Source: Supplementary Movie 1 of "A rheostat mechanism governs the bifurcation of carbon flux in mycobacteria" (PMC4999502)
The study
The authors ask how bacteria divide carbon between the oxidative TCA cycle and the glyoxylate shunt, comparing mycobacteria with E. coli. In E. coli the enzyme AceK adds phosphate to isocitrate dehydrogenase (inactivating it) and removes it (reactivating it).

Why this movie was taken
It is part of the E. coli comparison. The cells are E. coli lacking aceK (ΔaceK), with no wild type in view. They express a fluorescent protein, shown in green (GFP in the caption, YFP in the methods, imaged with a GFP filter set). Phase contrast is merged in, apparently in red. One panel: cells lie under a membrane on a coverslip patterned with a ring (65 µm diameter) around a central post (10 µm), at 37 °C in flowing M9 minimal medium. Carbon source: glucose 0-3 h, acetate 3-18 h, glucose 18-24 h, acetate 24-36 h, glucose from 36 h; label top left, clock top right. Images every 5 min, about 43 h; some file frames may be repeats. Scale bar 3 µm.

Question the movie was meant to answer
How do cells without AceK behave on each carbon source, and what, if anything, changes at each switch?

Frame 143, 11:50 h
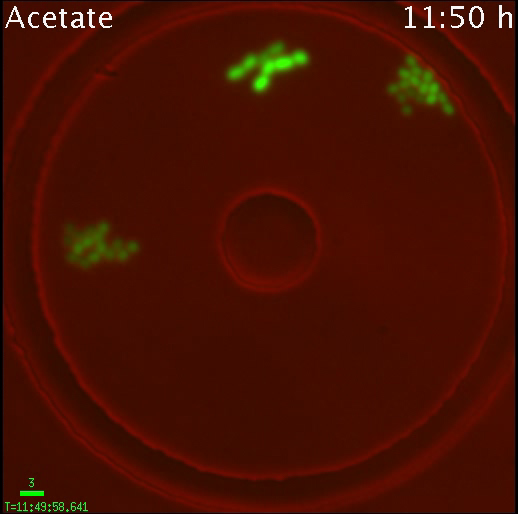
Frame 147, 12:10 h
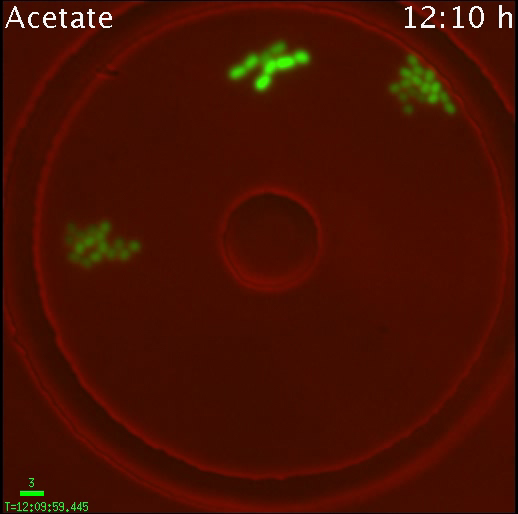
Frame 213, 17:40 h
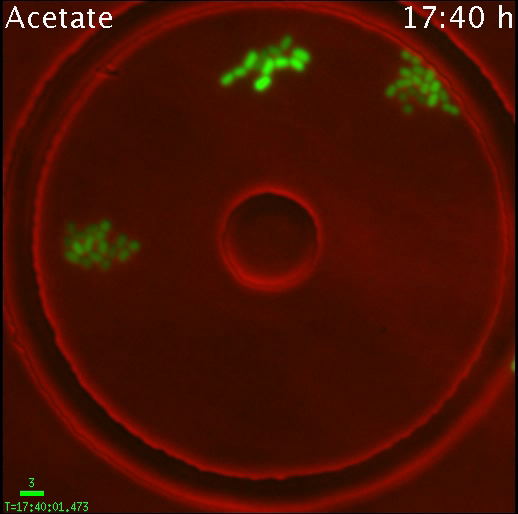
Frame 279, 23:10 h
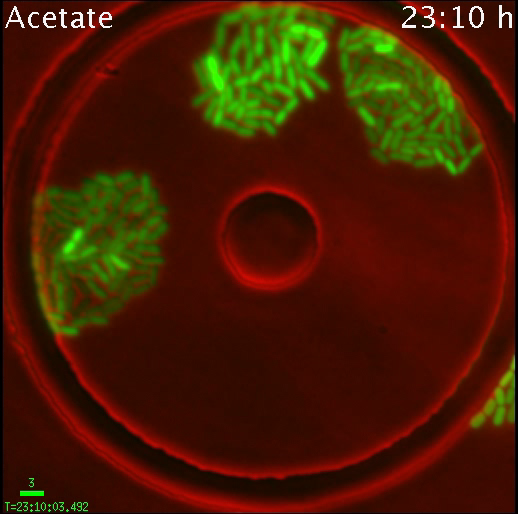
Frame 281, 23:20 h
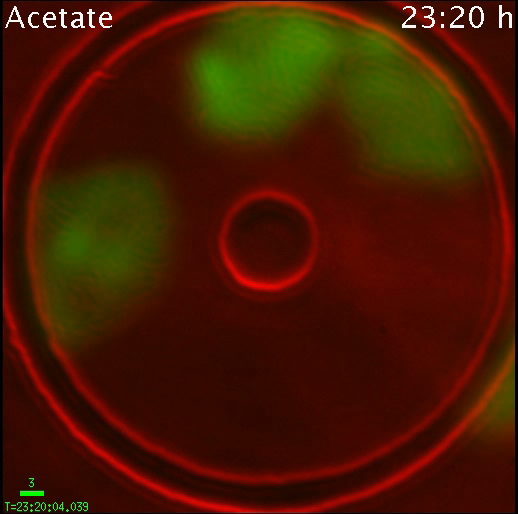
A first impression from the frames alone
Cells without AceK leave a 10-11 h arrest and grow on acetate before glucose returns. Seen: after hours of stasis, rods in the brightest group lengthen from about 14:00 and divide by 17:40. The other two groups then spread, with the label still reading acetate until about 19:35. Established: net growth on acetate needs the glyoxylate shunt, and ICD outcompetes the lyase unless it is inhibited. Inference: cells with unphosphorylatable ICD can still partition enough isocitrate, perhaps through accumulated lyase or a raised isocitrate pool, so AceK may set the lag rather than permit growth. Recovery in separate groups argues against a rare suppressor.

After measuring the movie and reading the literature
Bacteria lacking AceK slowly resume growth on acetate
E. coli cells without the AceK enzyme, which the paper calls essential for growth on acetate, stop for about 10 hours after glucose is replaced by acetate, and then some cells in each of the three groups in view slowly lengthen and divide before glucose is due back.

E. coli needs the glyoxylate shunt to grow on acetate, and AceK is thought to open it by inactivating the competing enzyme, isocitrate dehydrogenase (established). The source paper calls AceK essential on acetate and cites this movie. The movie fits that claim poorly. First the limits: no wild type is in view, the medium was not sampled and no cells were sequenced, so cause and mechanism are untested.

After acetate arrives, cells make last divisions, become short and round, and stop by about 4:20. For roughly ten hours area does not change. It then rises in 3 of 3 groups: breaks at 14.5-16.3 h, 15-18 % more area by 18 h, rates of 0.07-0.10 /h. Cells visibly lengthen and divide. The recovery is uneven. Of 17 cleanly tracked cells, 6 had lengthened by at least 10 % at 16.5 h, two in each group; 11 had not. One cell that stayed round resumed only after glucose.

Was it really acetate? The label, the caption and Fig. 3b give different schedules, but growth restarts before glucose on all three. Growth also changes after each of the four label changes, including a sharp break at 19.9 h (area 3-4 fold faster), which is a built-in control for glucose.

In the second acetate period the recovery is weaker: the left group reaches 1.06 and the right only 1.02 by 33.8 h, with divisions at the colony edges. Later growth at 0.09 /h falls after the caption's glucose time, so it depends on the label.

My inference is that loss of AceK delays and slows growth on acetate without abolishing it in at least some cells (about 0.5). Trace glucose or another carbon source is the main rival (about 0.25); gradual acceleration and an optical drift over 10-21 h keep it open. Suppressors are less likely, with growers in three separate groups, but not excluded.

In the paper, Fig. 3a is flat for 15 h, where the movie predicts +28-36 % by the end; this counts against my reading. Fig. 3b has no still between 9 and 18 h. Table 2 reports ICD activity in ΔaceK cells 'grown' on acetate, which sits uneasily with essentiality. The nearest paper opened, PMC4299493, shows wild-type E. coli splitting into growing and dormant cells after such shifts. What is left as new is late restart of an aceK null in acetate; older aceK genetics could not be read. Wild type beside mutant, with a dye in one medium, would decide it.

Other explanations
1. Trace glucose or another carbon source (leak, exchange in tubing, carbon from the membrane): about 0.25. For: gradual acceleration; optical drift in the same hours; medium not sampled. Against: no growth for 10 h under flow; sharp break at 19.9 h when full glucose arrives; weaker recurrence in the second period.

2. Switch times wrong, glucose present early: about 0.05. For: label, caption and Fig. 3b disagree. Against: growth changes follow the label 4 of 4 times and restart precedes glucose on all three schedules.

3. Suppressor mutation: about 0.08. For: strong selection; only 6 of 17 tracked cells had lengthened by 16.5 h. Against: growers in each of three groups. A suppressor already in the inoculum is not excluded, though a second arrest of about 7 h does not favour it.

4. Residual aceK function or wild-type contamination: about 0.05. The strain is a stock-centre null and its culture is flat on acetate. Genotype not tested here.

5. Stores or cross-feeding: about 0.05. Growth beginning after 10 h of arrest makes stores unlikely; cross-feeding still needs an outside carbon source.

6. Imaging artefact: under 0.02. Divisions are visible and one cell lengthens as its width shrinks.

Separate question: the lag may owe little to AceK, since wild-type E. coli also splits into growing and dormant cells after such shifts. Fig. 3a wild type shows no evident lag, but not in this device.

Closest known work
Nearest: PMC4299493 (Kotte et al. 2014; passages opened). E. coli shifted from glucose to acetate and other gluconeogenic carbon sources splits into growing and dormant cells, causing an apparent lag; about half adapt at 2 g/l acetate, some non-growers divide reductively, dormant cells resume on glycolytic carbon, suppressors excluded. Same: arrest, small round cells, mixed fates, restart on glucose. Different, and what is left as new: an aceK null, and cells that had stopped restarting hours later while still in acetate.

PMC4999502 (source, opened): same strain and movie, concludes that AceK is essential on acetate.

PMC2645677 (passages opened): modelling of ICD phosphorylation; no aceK-null growth data in the passages returned.

PMC3680233 (passages opened): ΔaceK for carnitine production; no acetate growth test found.

PMC5909895 (searched for aceK, no match); PMC6591243 (searched for acetate and knockout, no match).

The original aceK-null and suppressor papers from the LaPorte group are remembered, not read; they were not found in the open collection, so prior reports of slow growth cannot be excluded.

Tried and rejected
Focus or threshold artefact: rejected, because area, fluorescence and single-cell length agree and cells divide. Label error: rejected, because growth changes track the label 4 of 4 times and restart precedes glucose on every schedule. A brightness step as an independent marker of the switch: none found, so switch times rest on growth and label alone. My earlier wording that 'most cells' grow: withdrawn, since the clean tracks give 6 of 17 by 16.5 h. My earlier 'six-fold' glucose jump: corrected to about 3-4 fold in area and 7-9 fold in fluorescence. Automatic cell counts per group were unstable through merging and were not used. A strict 'top group first' order: not well supported. Time stamps on the Fig. 3b stills: too small to read.

